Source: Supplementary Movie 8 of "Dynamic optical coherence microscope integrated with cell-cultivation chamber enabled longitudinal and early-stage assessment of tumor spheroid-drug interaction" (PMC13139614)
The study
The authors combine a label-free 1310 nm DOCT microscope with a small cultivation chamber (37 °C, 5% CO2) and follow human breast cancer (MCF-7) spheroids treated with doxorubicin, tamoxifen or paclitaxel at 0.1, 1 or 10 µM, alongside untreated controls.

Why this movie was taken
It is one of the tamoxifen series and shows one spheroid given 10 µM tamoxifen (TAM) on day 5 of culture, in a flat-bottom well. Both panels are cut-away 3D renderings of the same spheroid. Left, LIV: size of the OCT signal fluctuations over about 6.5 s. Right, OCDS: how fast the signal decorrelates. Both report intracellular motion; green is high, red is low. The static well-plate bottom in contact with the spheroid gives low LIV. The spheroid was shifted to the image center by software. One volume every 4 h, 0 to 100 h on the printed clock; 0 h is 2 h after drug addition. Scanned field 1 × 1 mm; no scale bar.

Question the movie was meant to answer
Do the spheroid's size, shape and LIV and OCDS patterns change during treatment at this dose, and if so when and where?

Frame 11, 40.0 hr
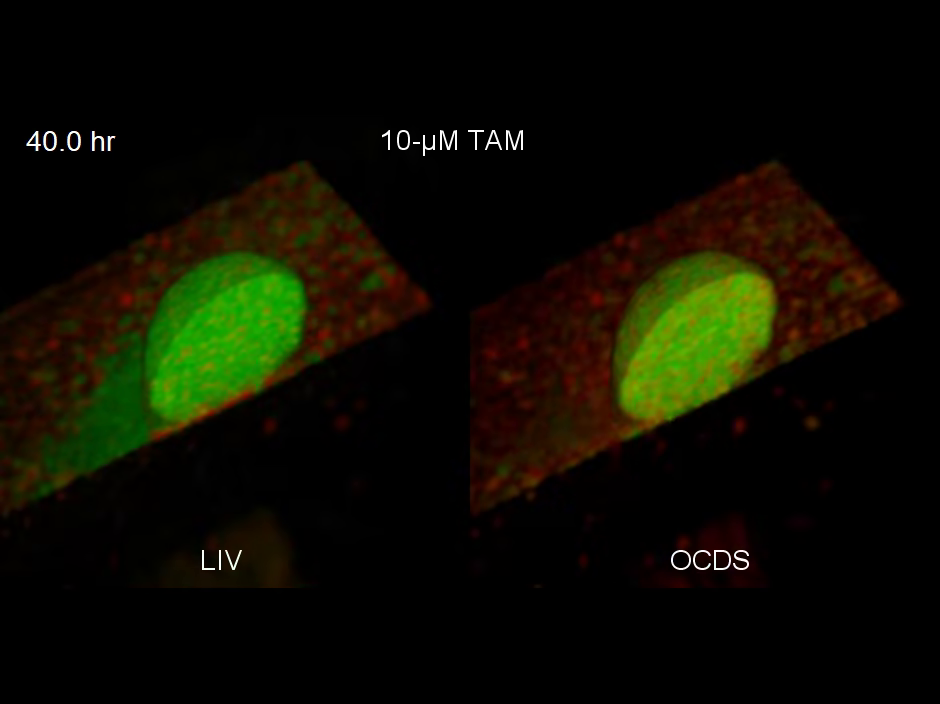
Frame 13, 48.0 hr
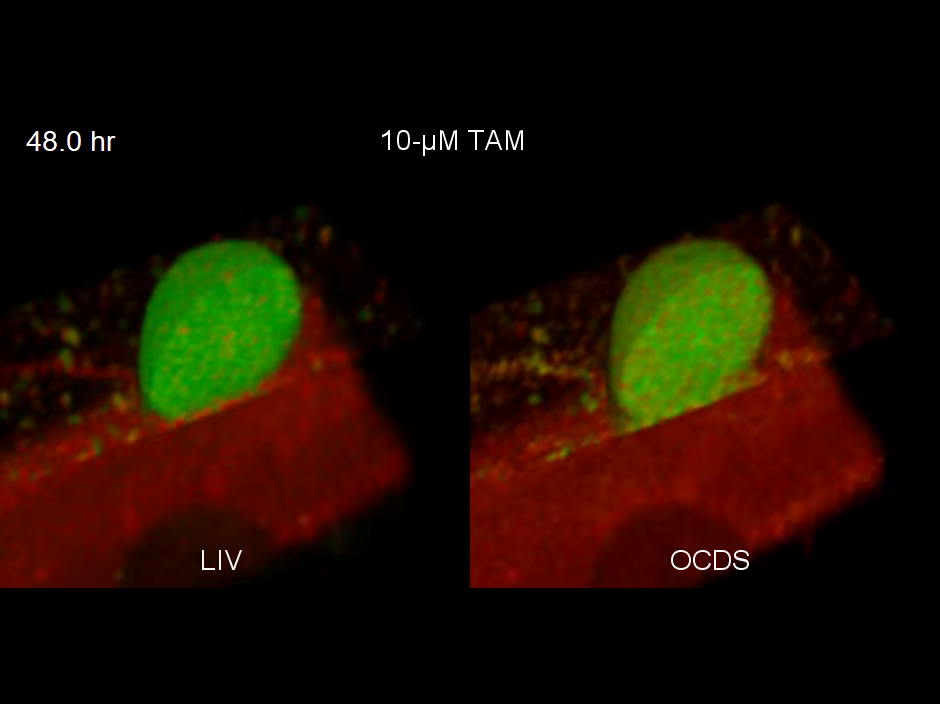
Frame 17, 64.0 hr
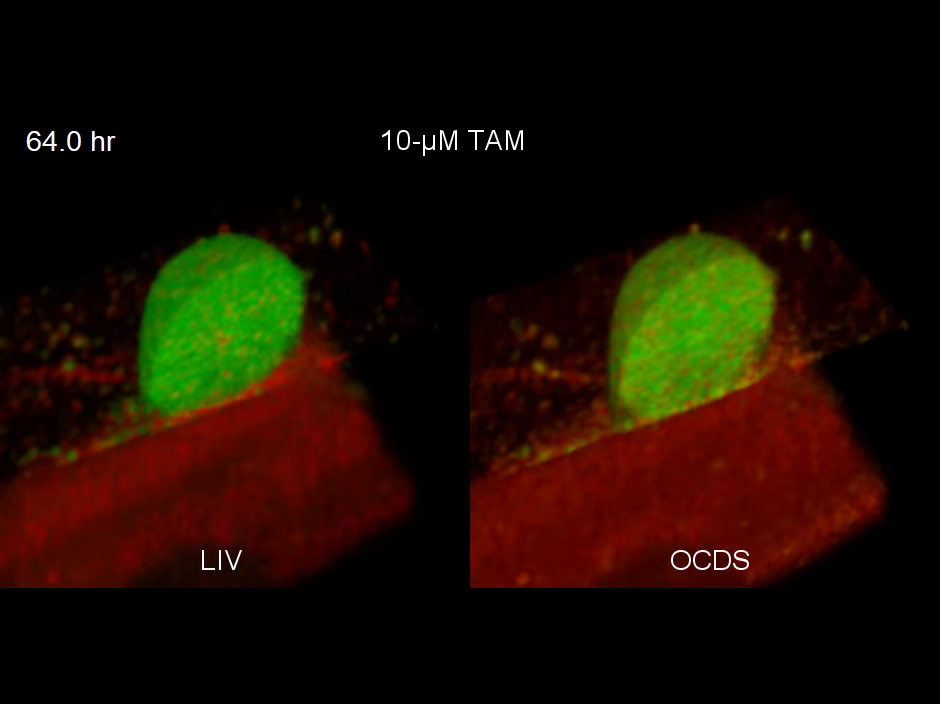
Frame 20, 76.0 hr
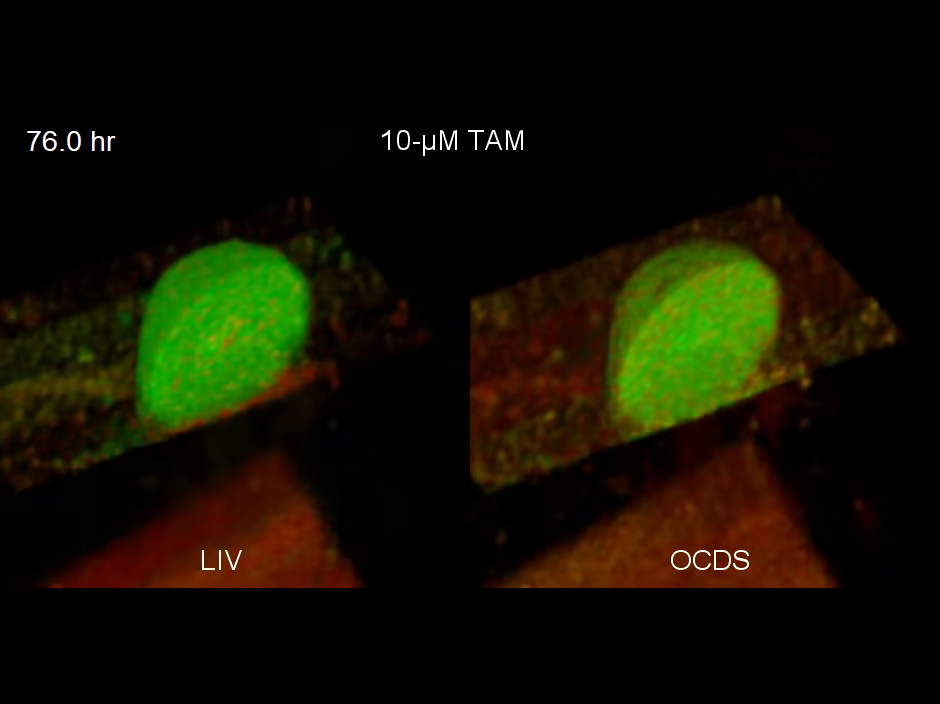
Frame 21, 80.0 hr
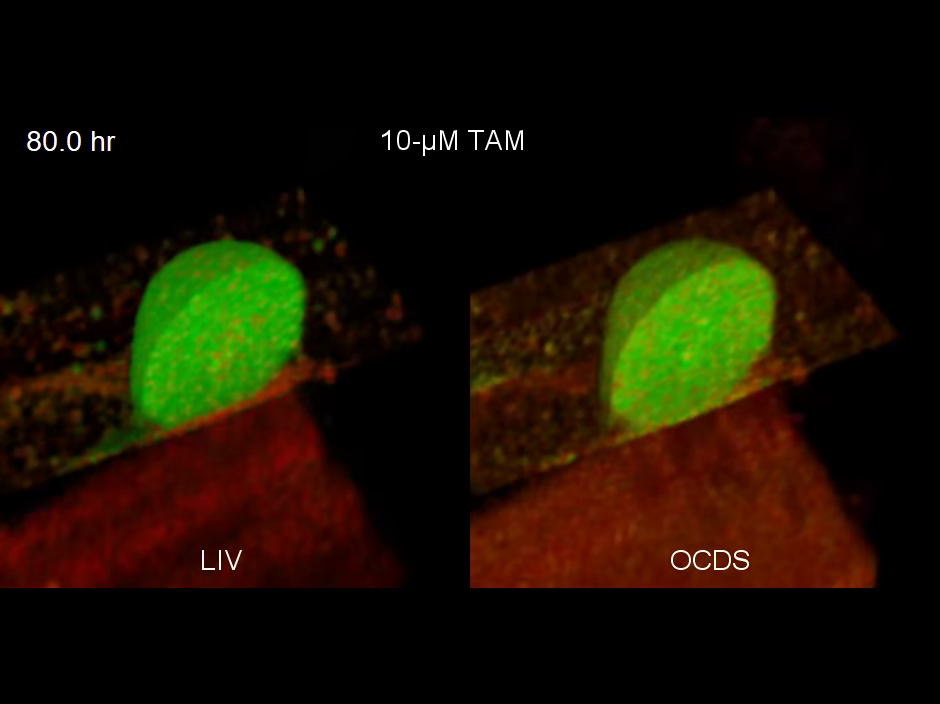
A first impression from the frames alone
OCDS rises under 10 µM tamoxifen, starting in the centre rather than at the drug-exposed surface. Seen: from 28 h the middle decorrelates faster than the rim, and the level climbs with swings until about 84 h while LIV stays high. Established: drug, oxygen and nutrients enter from the surface, and starving or dying cores are expected to lose motion. The series comparison in the notes says the untreated and lower-dose spheroids stayed level or fell. Inference: interior cells may have changed organelle traffic or content, for example drug-filled lysosomes, a metabolic shift or altered cytoskeletal stiffness. OCDS covers a fixed delay window, so a change in which motion enters that window is as plausible as a general speed-up.

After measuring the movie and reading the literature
Tamoxifen speeds up spheroid centre before rim
In both of the two breast cancer spheroids measured at the highest tamoxifen dose, a label-free signal of how fast cell contents move rose more in the middle than at the rim and later fell in the middle, although the paper's text says tamoxifen did not change this signal in the main experiment.

Motion in the core of a tumour spheroid is expected to fade as oxygen and nutrients run short, and a drug from the medium is expected to act on the surface first. In this 10 µM tamoxifen spheroid the centre instead gained OCDS for about three days. What could not be tested comes first: five of the seven 10 µM replicates, raw SNR, the Study-2 control movie, other delay windows, and any stain.

I read hue in rings on the cut face of all 26 frames of the four tamoxifen-series movies. At 10 µM the centre climbed from 83 to 96 degrees between 8-24 h and 68-84 h. By 28-44 h it had gained 6.7 degrees, the outer rings 3.8 and 1.7. After 84 h it turned down while the rim still rose; at 100 h they were level. LIV stayed roughly flat until late. The contrast survives at equal depth, in raw pixels and at matched display brightness. The first reader was right about centre first, but the contrast starts by 8 h, not 28 h. Against it, the first frame is high everywhere, so the gain counted from 0 h is smaller and the outermost ring gains only late.

A centre faster than the rim is not specific to the dose: it appears at 1 µM, and briefly in control and 0.1 µM before their cores collapse. An absolute rise across rings occurs only at 10 µM, in 2 of 2 spheroids and 0 of 3 others.

In the second 10 µM spheroid, imaged every 30 minutes, the centre rose from 71 to 97 degrees in 25 h against 79 to 85 at the rim, then collapsed to 42 by 60 h while the middle ring stayed high. It began with a slow core, so part of the rise is recovery; the ring outside that core still gained twice as much as the rim. Its untreated counterpart shows a growing red core from 31.5 h. By eye, en face views at 20-40 h look nearly even, which weakens the claim.

I infer a temporary phase of altered motion, led by the interior, before motion is lost. Whether transport is faster is unknown: OCDS covers 0.2-1.2 s delays and a limited velocity range. Smaller size may explain the gradient but not the rise.

The paper plots the whole-spheroid rise (Fig. 6d-II; Fig. 8d), but its caption and Discussion say tamoxifen did not change the dynamics. It describes no centre-to-rim order. Earlier sparse sampling reports only decline at this dose. Decisive test: shell-wise OCDS in all seven replicates with SNR, several delay windows and a live/dead stain.

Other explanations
1. Optical or SNR effect: the centre is also brighter than the rim, and this excess grows with the OCDS contrast. Against: contrast persists at matched displayed brightness and same depth; brightness-hue correlation is weak and negative, -0.27 in the main rim. Displayed brightness is only a proxy for SNR; multiple scattering is untested. About 15-20% as main cause.
2. Size alone: 10 µM spheroids are smaller (Fig. 6a-II) and may keep a pre-necrotic interior longer. For: 1 µM has a similar centre-rim contrast and control a small one. Against: only at 10 µM (2 of 2, against 0 of 3 other movies) does the absolute level rise across rings; by the volume plot control passed the same sizes at about 20-50 h at only 66-76 degrees in the centre. It may explain the gradient, not the rise. About 15%.
3. Lysosomal trapping of tamoxifen, metabolic shift or cytoskeletal softening: possible, untested here, none separated. At most 10% for any one as stated.
4. Chamber or volume-wide drift: does not create a radial order and is not seen in the parallel control and lower doses. Under 5%.

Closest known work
Nearest is the source, PMC13139614 (opened): plots the mean rise at 10 µM; left as new is only the centre-to-rim order and its sequence with centre decline.
PMC10858208 (opened): same cells, drug and metrics, separate spheroids at days 1, 3, 6; 10 µM TAM gave falling LIV and OCDS with dead cells. Opposite direction, too sparse to show a rise in the first two days. Concentric OCDS layers are reported there for 10 µM DOX.
PMC10505213, PMC8606131 (not opened, abstracts): other drugs, or method.
PMC9989825 (not opened, abstract): cationic amphiphilic drugs accumulate in lysosomes; a lead for mechanism only.

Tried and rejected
Smoothing or display brightness as cause: not supported. Depth gradient: not supported. Onset at 28 h: rejected, contrast begins by 8 h. Dose-specific centre-rim gradient: rejected, 1 µM shows a similar one; only the absolute rise is specific to 10 µM. Rim dips at 56 and 68 h: mask leak into the well bottom. An actual moving front: not shown, only an earlier and larger gain inside and a later gain at the rim. Other folders listed in /data could not be viewed and were not used. No direct match in searches on OCDS velocity response or tamoxifen in lysosomes or hypoxic cores. The Study-2 control was seen only in figures.

